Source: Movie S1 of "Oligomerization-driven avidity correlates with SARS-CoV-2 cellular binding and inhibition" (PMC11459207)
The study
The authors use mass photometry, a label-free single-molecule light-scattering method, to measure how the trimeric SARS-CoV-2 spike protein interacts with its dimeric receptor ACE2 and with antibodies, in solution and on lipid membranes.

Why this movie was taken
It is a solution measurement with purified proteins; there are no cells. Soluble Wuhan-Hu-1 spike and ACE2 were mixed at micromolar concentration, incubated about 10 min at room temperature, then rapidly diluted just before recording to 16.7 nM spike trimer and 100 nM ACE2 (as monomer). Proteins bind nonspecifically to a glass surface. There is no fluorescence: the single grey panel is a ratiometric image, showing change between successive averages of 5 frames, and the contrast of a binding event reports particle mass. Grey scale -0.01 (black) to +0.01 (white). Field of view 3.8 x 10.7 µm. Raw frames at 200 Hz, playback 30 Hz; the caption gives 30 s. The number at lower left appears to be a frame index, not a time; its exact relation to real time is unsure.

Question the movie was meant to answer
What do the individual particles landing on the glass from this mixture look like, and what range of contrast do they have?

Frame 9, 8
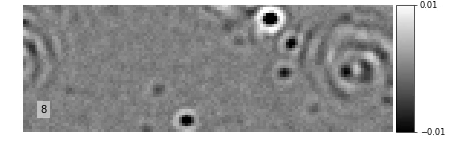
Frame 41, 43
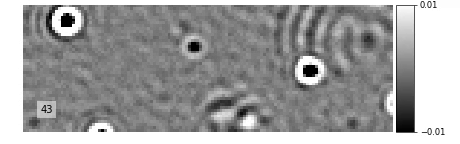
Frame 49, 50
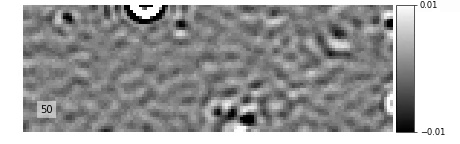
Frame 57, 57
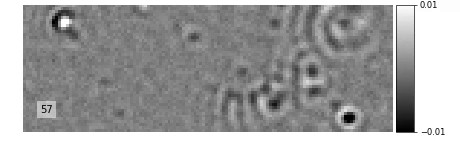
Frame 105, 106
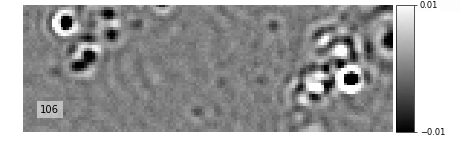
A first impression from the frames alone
Off-scale landings seem to form two repeated grades, moderate halo and saturated halo, rather than a continuum. Seen: isolated off-scale cores recur with similar unsaturated halos (frames 1201, 2713, 3082, two in 3310). Others have fully white halos (frames 1261, 1716, 1830, 2968, 3310, 3937, 3993). Both kinds share one frame at 3310, so focus and illumination are the same there. Known: dimeric ACE2 has two binding sites and could bridge trimeric spikes. Inference: the moderate grade could be one spike with few receptors, and the stronger grade could be multi-spike assemblies. Aggregates or contaminants are equally possible, and the clipped scale hides the true values. Averaging phase could turn some strong landings into moderate ones.

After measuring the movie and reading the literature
Clipped scale probably creates two particle grades
Heavy spike–receptor particles landing on glass seem to come in two strengths, but a grey scale that cuts off strong signals is enough to produce that look from one broad range of sizes, and the paper's own mass histograms show no separate heavy grade.

When spike and dimeric ACE2 are mixed at micromolar concentration, one receptor can bridge two spikes, so assemblies of many sizes are expected. The first reader saw heavy landings of two kinds, grey halo and pure white halo, and asked whether they are two repeated sizes.

What could not be tested comes first. The movie is clipped, only every seventh frame is available, and there is no blank, spike-only or monomeric-receptor movie. My statistical test can catch two sharp, well-separated grades but usually misses broad ones: power is 80% for razor-sharp grades at the contrasts I fitted, and 16% if each is 15% wide. Broad overlapping classes therefore remain possible.

The two looks are real. Among 167 separate clean landings, displayed halo brightness is two-humped, with 22 in the middle range and 53 near saturation. But the halo is about a sixth of the core, so on a scale ending at 0.01 any core deeper than about 0.05 has a white halo. Contrast fitted from unclipped pixels shows no significant second mode: p 0.50 for all landings, 0.11 to 0.35 in three subsets. A smooth one-mode sample passed through the clip recreates the humps, so clipping is sufficient. One particle is moderate at 3305 and saturated at 3312; 6 of 55 strong landings do this, so averaging phase is a contributor only.

Some results go the other way. A two-component fit is preferred by 10-20 BIC units, though one-mode skewed samples often do the same. Simple continuous models produced too few saturated halos, 10-12% against 31%. Moving the clip moves the boundary, but simulated real grades behave alike, so this is no evidence against grades.

The strongest evidence is the paper's. Its calibrated histograms, pooled from replicates, fall as a tail to 20 MDa without a separate heavy grade. At 100 nM ACE2 single spikes with one and two receptors form peaks, so some moderate landings are probably those, and many saturated ones multi-spike. That part of the reader's inference is reasonable, but it rests on the paper and a rough mass scale. The one monomeric-ACE2 inset shows two bright and two moderate halos, so a white halo does not by itself indicate bridging. Native mass spectrometry independently finds two spikes on one ACE2 dimer.

Conclusion: the grades are most likely made by the display (about 80%). What is left as new is only a caution about reading size classes from clipped halos in this movie.

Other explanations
(a) Two sharp heavy grades: about 3%. Against: dip, 80-100% power for well-separated sharp grades, and the paper's tail. (b) Two broad overlapping classes, e.g. single spikes with ACE2 (0.55-1 MDa, peaks in SI Fig. S1a at 100 nM) plus a continuous multi-spike tail: about 15% as a cause of the visible grades; BIC for, no test here against it, but the paper plots this structure already. (c) Averaging phase alone: about 2%; real but only 6 of 55 strong landings. (d) Spike-only oligomers or non-specific aggregates as the identity of some heavy landings: compatible with any of these and not excluded; spike alone and monomeric ACE2 also reach above 4 MDa, less often. (e) Focus or illumination: unlikely, both looks share frame 3312.

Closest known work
Nearest: PMC11459207 (source, opened): calibrated histograms of the same mixture with a continuous heavy tail; what is left is only the caution that clipped halos mimic size grades. PMC10103161 (opened at passages): native mass spectrometry, two spikes bridged by one ACE2 dimer (about 1.2 MDa) and broad higher oligomers; no landing images. PMC9680610 (opened at passages): mass photometry, one or two ACE2 dimers per spike; no heavy tail in passages read. PMC13181760 (opened at one passage): Omicron stoichiometries and avidity.

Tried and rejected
Early fits used badly resampled pixels and hinted at a gap near 0.035-0.04; not significant after native pixels were recovered. Generic exponential, power-law and lognormal nulls did not match the saturated fraction or the halo dip, so I used a smoothed copy of the data; this is a weaker null because it is built from the data and smoothing can hide a gap. Re-clipping was first taken as decisive; simulation showed it is not.

